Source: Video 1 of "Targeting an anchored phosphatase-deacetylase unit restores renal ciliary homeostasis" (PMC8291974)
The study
The authors work on mouse kidney collecting-duct cells in culture (mIMCD3) and ask what the anchoring protein AKAP220, which holds several signalling enzymes together, does for primary cilia and the cytoskeleton. They compare wild-type cells with gene-edited lines.

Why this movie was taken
It is the wild-type example in a set of three fluorescence recovery after photobleaching (FRAP) movies; the other two show edited lines. Cells were transfected with lifeact-GFP, a fluorescent probe that labels actin filaments, shown here in grey scale. The text says actin fibres at cell-cell junctions were targeted. Live cells at 37°C were imaged on an OMX SR microscope with a 60X oil objective. Five images were taken, a spot was bleached with a 488 nm laser for 0.05 s, then images were taken every 100 ms; the methods say for 10 s, the results describe 20 s. Single panel, no clock or scale bar visible in the frames supplied; playback speed and the position of the bleached spot are not stated.

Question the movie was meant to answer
In a wild-type cell, does the lifeact-GFP signal change in the bleached region after the laser pulse, and if so how fast and how completely?

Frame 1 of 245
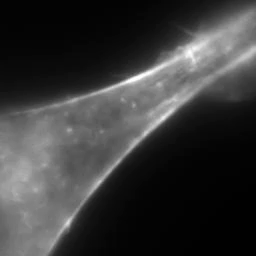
This kidney collecting-duct cell holds its shape with actin filaments bundled beneath its membrane, and lifeact-GFP marks them: two continuous bundles run along its inward-curving sides and converge where the cell narrows into an extension. In other adherent cells, such concave edges form when myosin pulls on actin bundles anchored at their ends, so these are probably under tension. A few fine spikes and a dense actin patch sit where the extension begins, and small puncta, possibly endocytic or vesicle-associated actin, dot the interior. The diffuse signal between them combines unbound probe with the thin cortical meshwork, and is brighter in the broad part of the cell, probably because it is thicker there.

Filaments normally gain and lose subunits continuously, while AKAP220 gathers signalling enzymes that can influence this balance. The laser will destroy fluorescence in one spot without necessarily harming the filaments, so any returning signal must come from unbleached probe moving in. Lifeact binds weakly and exchanges within seconds or less in other studies, so recovery will report probe diffusion and rebinding as well as actin turnover.

For now both bundles look unbroken, with no bleached gap, consistent with the pre-bleach state. The dark surroundings could hold untransfected neighbours, so the frame cannot confirm that these edges are junctions.

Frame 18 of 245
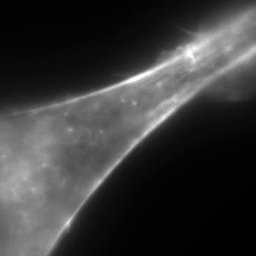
The cell keeps its edge bundles in place over this interval: both run unbroken along the same curves, with no bleached gap and no dimming beyond flicker. Their steady outline suggests that tension and anchorage stay balanced, although individual filaments could exchange subunits within a bundle without changing its shape. The dense actin patch at the start of the extension persists too.

The interior is slightly less still. One of a close pair of puncta sits a little nearer the upper bundle, another has become more diffuse, and the fine texture in the broad part has shifted. These changes fit small vesicle-associated or cortical actin structures moving or drifting out of focus, but are too slight to tell which.

No recovery can be read, because nothing has been bleached. Each camera image is held for about six movie frames, so this is only the fourth image of the cell, and none of the four shows a gap. The images before this one and this one itself therefore serve as the unbleached baseline.

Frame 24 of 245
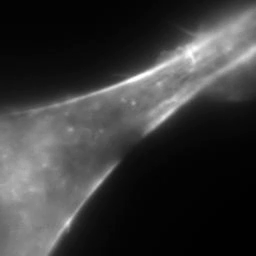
The laser has now destroyed the lifeact-GFP fluorescence along a stretch of the lower edge bundle, below where the cell starts to narrow, while the actin itself probably remains. The bundle on either side still lies on its old curve, and neither end has recoiled. In other cells, cutting a tensed bundle makes its ends spring apart, so this gap is better read as bleached probe on largely intact filaments.

The neighbouring cytoplasm has dimmed too, in a shadow that fades gradually inward. The beam probably also bleached unbound and cortical probe there, and mobile molecules are likely already mixing across its border. The bundle segment no longer stands out from that cytoplasm, so little bright probe has rebound to its filaments yet.

The opposite bundle and the dense patch keep their brightness, so the loss is local. The earlier frames were therefore most likely pre-bleach, and recovery can be judged from here.

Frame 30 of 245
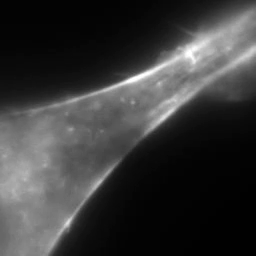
Unbleached lifeact-GFP is already returning to the bleached stretch and binding its actin. A thin, faint line now joins the two bright ends of the lower bundle and stands slightly above the cytoplasm beside it, where at the previous frame there was only a dim, blurred edge. The line follows the bundle's old curve and the ends have not moved, which strengthens the view that the laser bleached probe without cutting filaments.

The cytoplasmic shadow has become shallower and its border more diffuse, as expected if unbound probe is diffusing in from the cell body and then settling on the filaments. So early a return probably reflects probe exchange more than new filament assembly, though the image cannot separate them. The line is fainter in the middle than near the ends, which fits inflow from the sides but also weaker bleaching at the spot's margins.

Recovery is still far from complete: the segment remains much dimmer than the flanking bundle.

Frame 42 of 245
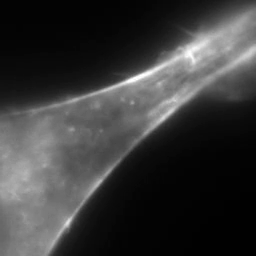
Lifeact-GFP keeps reloading the bleached stretch of the lower bundle, which is again a continuous, clearly defined line rather than a faint trace. The middle has regained about half of the brightness it lost and stands out more from the cytoplasm beside it, so bright probe is collecting on the filaments and not just refilling the space around them. Bleached probe probably falls off and bright probe takes its place.

The whole stretch brightens, but the deficit also spreads: it becomes broader as it becomes shallower, and the flanking bundle toward the extension dims slightly. Bright and bleached probe are therefore probably trading places along the bundle, through repeated unbinding, short diffusion and rebinding, as well as with the adjoining cytoplasm. Severed or growing filament ends would instead close the gap as sharp fronts, although some actin turnover could contribute.

The cytoplasmic shadow is shallower but not gone, having regained a little under half of its loss. Because bundle and surroundings refill at much the same pace, delivery of bright probe may still limit recovery. The middle remains the dimmest part of the bundle.

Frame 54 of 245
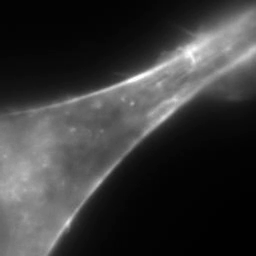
Bright lifeact-GFP is still replacing bleached probe on the actin of the lower bundle, but the visible gain is smaller than in the first moments after the pulse. The middle of the bleached stretch has now regained close to two thirds of its loss and blends more smoothly into its flanks, though it remains the faintest part. The opposite bundle and the dense actin patch did not brighten with it, so the gain is local and not a change in overall signal.

The cytoplasm and thin cortex beside the segment brighten in step with the bundle, and their shadow is still measurable. The unbound pool cannot simply have mixed first and left binding as the only slow step. More likely, probe repeatedly binds and releases as it spreads through actin-rich surroundings, so diffusion and exchange are coupled; blurred light from the bundle could also lift the signal beside it. A smaller gain is also expected because fewer sites still hold bleached probe.

The bundle keeps its curve and both ends stay in place, further evidence against severed filaments. Whether the remaining deficit will fill or reflects slowly exchanging probe cannot be judged yet.

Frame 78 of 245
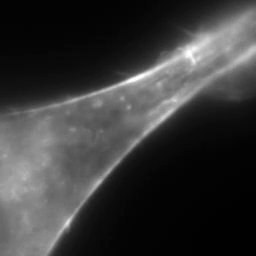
Lifeact-GFP is still filling the remaining deficit in the lower bundle, but slowly. The middle of the bleached stretch rises from about two thirds to three quarters of its lost brightness, leaving a shallow, broad dip where there was a distinct dim segment. This gain took about twice as many frames as the previous interval. The adjoining cytoplasm and cortex gain by a similar fraction, so supply of bright probe through the surroundings probably still contributes to the pace, alongside unbinding and rebinding on the filaments. The residual deficit could be slowly exchanging probe, actin turning over slowly, or bleached probe now spread over a wider stretch; the image cannot separate these.

The bundle keeps its curve, so its load-bearing structure appears undisturbed.

Inside the cell, one of the paired puncta drifts steadily away from the upper bundle toward the cell body and dims slightly, while its partner hardly moves. That independent motion argues against whole-cell drift and fits a mobile vesicle-associated actin structure, with the dimming from actin loss or a focus change. A soft actin patch closer to the upper bundle, on the cell-body side of the pair, becomes brighter and larger, probably by local assembly or by entering focus.

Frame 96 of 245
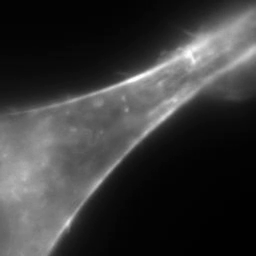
The lower bundle's actin has regained about four fifths of the lifeact-GFP signal it lost, and the gain has become slow. The middle of the bleached stretch brightens only a little over this interval and remains slightly fainter than its flanks, with no edge left to mark where the pulse struck. The neighbouring cytoplasm also creeps upward only slightly and stays somewhat short of its level before the pulse. Such slowing is expected as fewer sites hold bleached probe and as the differences that drive diffusion shrink. Part of the shallow dip was there before the pulse, when this stretch was already weaker than the bundle toward the extension, so it should not be read as an immobile fraction by eye.

Inside the cell, the same punctum continues away from the upper bundle and toward the cell body while its partner moves far less, supporting independent motion. It has not faded further and looks compact, so its earlier dimming was more likely a focus change than actin loss. Its carrier, perhaps a vesicle, cannot be identified here.

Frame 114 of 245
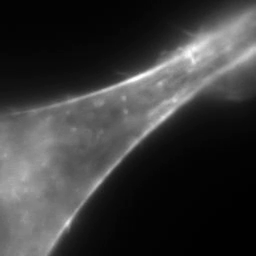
The lower bundle's actin gains a further small share of lifeact-GFP before settling. The formerly bleached middle goes from about four fifths to nearly nine tenths of its lost brightness, mostly before the last images of the interval, and blends better into its flanks; the adjoining cytoplasm rises slightly with it. Most accessible binding sites have probably exchanged their probe. Any slower exchange, from long-lived filaments or tightly packed ones, would now be hard to see by eye, so a small immobile fraction is neither shown nor excluded. The unchanged curve suggests that the bundle keeps its tension and anchorage while its label turns over.

Inside the cell, the mobile punctum shifts a little farther from the upper bundle and toward the cell body, mostly early in the interval, then nearly stops. It becomes fainter and more diffuse while its partner looks rounder and clearer. These opposite changes argue against a whole-image focus shift; the two puncta probably move separately in depth, although local actin gain and loss could look the same.

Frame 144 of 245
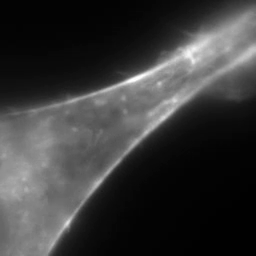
The lower bundle's actin holds its lifeact-GFP at a near-steady level: the formerly bleached middle gains nothing clearly above flicker, and the adjoining cytoplasm is almost unchanged. This longer interval supports a near-plateau in which bright probe binds about as fast as it leaves. A constant signal therefore does not mean static filaments, since balanced exchange is invisible once the label is evenly mixed. The faint remaining dip largely repeats the weaker stretch seen before the pulse; any deficit beyond that is about a tenth of the original brightness and extends into the flank toward the extension.

Finer actin in the interior continues to rearrange while the bundles keep their shape. The mobile punctum fades with little displacement while its partner stays clear, and another punctum nearer the extension becomes rounder and brighter. The soft patch by the upper bundle stretches toward the extension. A short strand just inside the lower bundle gains a clearer inner end, and faint texture where the cell starts to broaden resolves into a thin thread. Small structures are probably shifting in depth, or locally gaining and losing actin. A slight focus change could contribute, although the edge bundles stay similarly sharp.

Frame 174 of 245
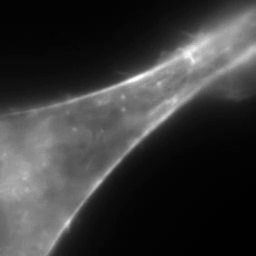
The lower bundle's actin keeps its lifeact-GFP at the near-plateau. The formerly bleached middle shows no gain beyond flicker and remains marginally fainter than its flanks, much as it was before the pulse, so any further exchange is either balanced or too slow to see here. With the bundle's curve also unchanged, the cell edge appears mechanically steady while its label probably continues to turn over.

The mobile punctum inside the cell creeps back toward the upper bundle while still edging slightly toward the cell body; its partner shifts less toward the bundle, and a third punctum nearer the extension barely moves. Only the crosswise part of its motion has reversed. That fits a vesicle or actin patch following a bent path through the cortical meshwork, with motor-driven transport and slow local flow both possible. The mobile punctum regains a compact, brighter outline, so its earlier fading was more likely movement in depth or focus than lasting actin loss. Meanwhile the thin thread where the cell broadens fades to a spot, and the short strand beside the lower bundle loses its distinct inner end, perhaps through similar depth shifts or local actin remodelling.

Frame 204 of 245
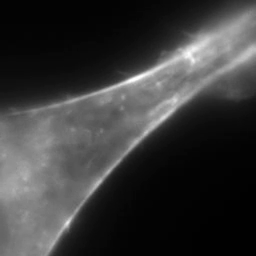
The lower bundle's actin keeps its lifeact-GFP near the plateau: any gain in the formerly bleached middle is about the size of flicker, and the slight dip and smooth curve persist. Several intervals with so little gain make continued fast filling unlikely. Most of the dip matches the lower brightness this stretch had before the pulse, so it probably holds less actin, or is thinner, than the bundle toward the extension. A small, slowly exchanging pool could account for the rest.

The mobile punctum moves diagonally, nearer the upper bundle and farther toward the cell body, and fades, while its partner holds position. The motion therefore belongs to that structure alone and continues in its earlier lengthwise direction. A vesicle or actin patch carried slowly along or within the cortical meshwork would fit, though no motor or track is labelled. The punctum nearer the extension stays put but fades somewhat. Where the cell broadens, short fine strands become less distinct while a spot beside them grows clearer. This probably reflects local actin remodelling or movement in depth, in a meshwork that stays mobile between steady edge bundles.

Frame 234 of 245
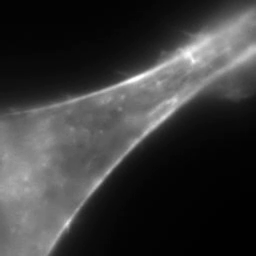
The lower bundle's actin gains slightly more lifeact-GFP: late in the interval the formerly bleached middle edges up by a few percent, while the curve is unchanged. The middle is still a little fainter than the flank toward the extension, but so it was before the pulse. In this wild-type cell, then, most visible recovery came soon after the pulse, followed by a long phase of nearly steady signal with a slow creep upward. That shows the label is largely exchangeable, but says less about the filaments, since lifeact can swap on and off actin that is not turning over. A true immobile fraction, if any, is small, and its size is uncertain because every image appears to have been adjusted to the same overall brightness.

The mobile punctum no longer approaches the upper bundle and edges toward the cell body, mainly later in the interval, while its partner barely moves. This extends its lengthwise drift and makes purely confined wandering less likely; slow transport or local flow fits better. Fine strands where the cell broadens fade, and the short strand inside the lower bundle becomes thinner and more linear, probably through local remodelling or movement in depth.

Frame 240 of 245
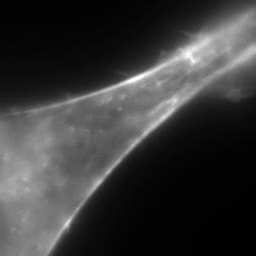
The lower bundle's actin shows no visible change in lifeact-GFP over this short interval, which spans a single camera step: the formerly bleached middle keeps the slight weakness it had before the pulse, and the bundle keeps its curve. Probe binding and release probably remain nearly balanced. The middle has regained about 94% of its lost brightness, half of it within three to four images of the first bleached one and about four fifths within the first third of the post-bleach record. If the 37 post-bleach images are spread over the stated 10 to 20 s, the half-time is about 1 to 2 s; if they are consecutive at 100 ms, it is 0.3 to 0.4 s. Lifeact in another cell type recovered with a half-time of 2.3 s (PMC5920084), whereas actin in stress fibres turned over with a time constant of about 5 min (PMC9639824). The pace here therefore fits probe exchange and diffusion, without excluding some fast actin turnover.

The mobile punctum and its partner both stay in place, a pause too short to show whether the punctum's drift toward the cell body has ended. A small spot near where the cell broadens fades, a change too small to separate actin loss from movement in depth.

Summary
This wild-type kidney collecting-duct cell is bounded by two actin bundles, probably tensed by myosin, that converge toward an extension. Lifeact-GFP binds these filaments reversibly and exchanges with unbound probe. Both bundles are unbroken in the four images before the pulse (frames 1–23). At frame 24 the laser has bleached a stretch of the lower bundle and nearby cytoplasm; the ends do not recoil, so the filaments are probably intact. A faint line returns by frame 30 and is clearly continuous by frame 42. The deficit broadens as it shallows, and the cytoplasmic shadow fades in step with it rather than ahead of it. This fits diffusion coupled to unbinding and rebinding, with actin turnover possibly contributing. Gains slow through frames 78–96, approach a plateau by 108–114, and creep up slightly to frame 240 with the bundle's curve unchanged. The opposite bundle shows no matching loss and recovery, while smaller interior actin structures keep moving and changing.

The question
Yes: signal in the bleached stretch falls to about a quarter of its earlier level and then recovers. It regains a quarter of the loss at frame 30, half between frames 42 and 48, four fifths by 96, nearly nine tenths by 108–114 and about 94% at the end. The file holds only 41 different images, each shown for six frames: four before and 37 after the pulse. Spread over 10–20 s, the half-time is about 1–2 s and the near-plateau comes at about 4–8 s; consecutive images at 100 ms would give 0.3–0.4 s and 1.4 s, so the seconds remain uncertain. Recovery is nearly complete, and the remaining dip mostly repeats a weaker stretch present before the pulse. Overall brightness appears equalised from image to image, so a small immobile fraction cannot be sized. In the single companion cells, half recovery takes longer, about 10 images without AKAP220 and 7 in the PP1-binding mutant, but geometry differs and one cell per line is only an illustration. No frame separates probe exchange from actin turnover or confirms a cell-cell junction; in other cells lifeact exchanges in seconds (PMC5920084) and stress-fibre actin in minutes (PMC9639824).

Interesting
1. The mobile punctum advances toward the cell body in most image steps and ends well displaced, while its partner shifts only slightly; only its crosswise motion reverses. Slow transport along a bent path or very local flow would fit. I am confident of the movement, not its cause. Tracking with an endosome marker, with and without myosin or microtubule inhibitors, would test it.

2. A patch beside the upper bundle, faint at frame 1, is clear by frame 54, stretches toward the extension, opposite to the punctum, and has divided into several spots by 240. It could be local actin assembly, or structures entering focus; I am moderately sure of the change. Z-stacks with an Arp2/3 marker, and Arp2/3 inhibition, would help.

3. A bright knot on the lower bundle, toward the cell body from the bleached stretch, stays in place throughout at steady brightness. It might be an adhesion anchoring the bundle; the persistence is clear, the identity a guess. Paxillin imaging, then laser cutting beside it to see whether it holds, would test this.

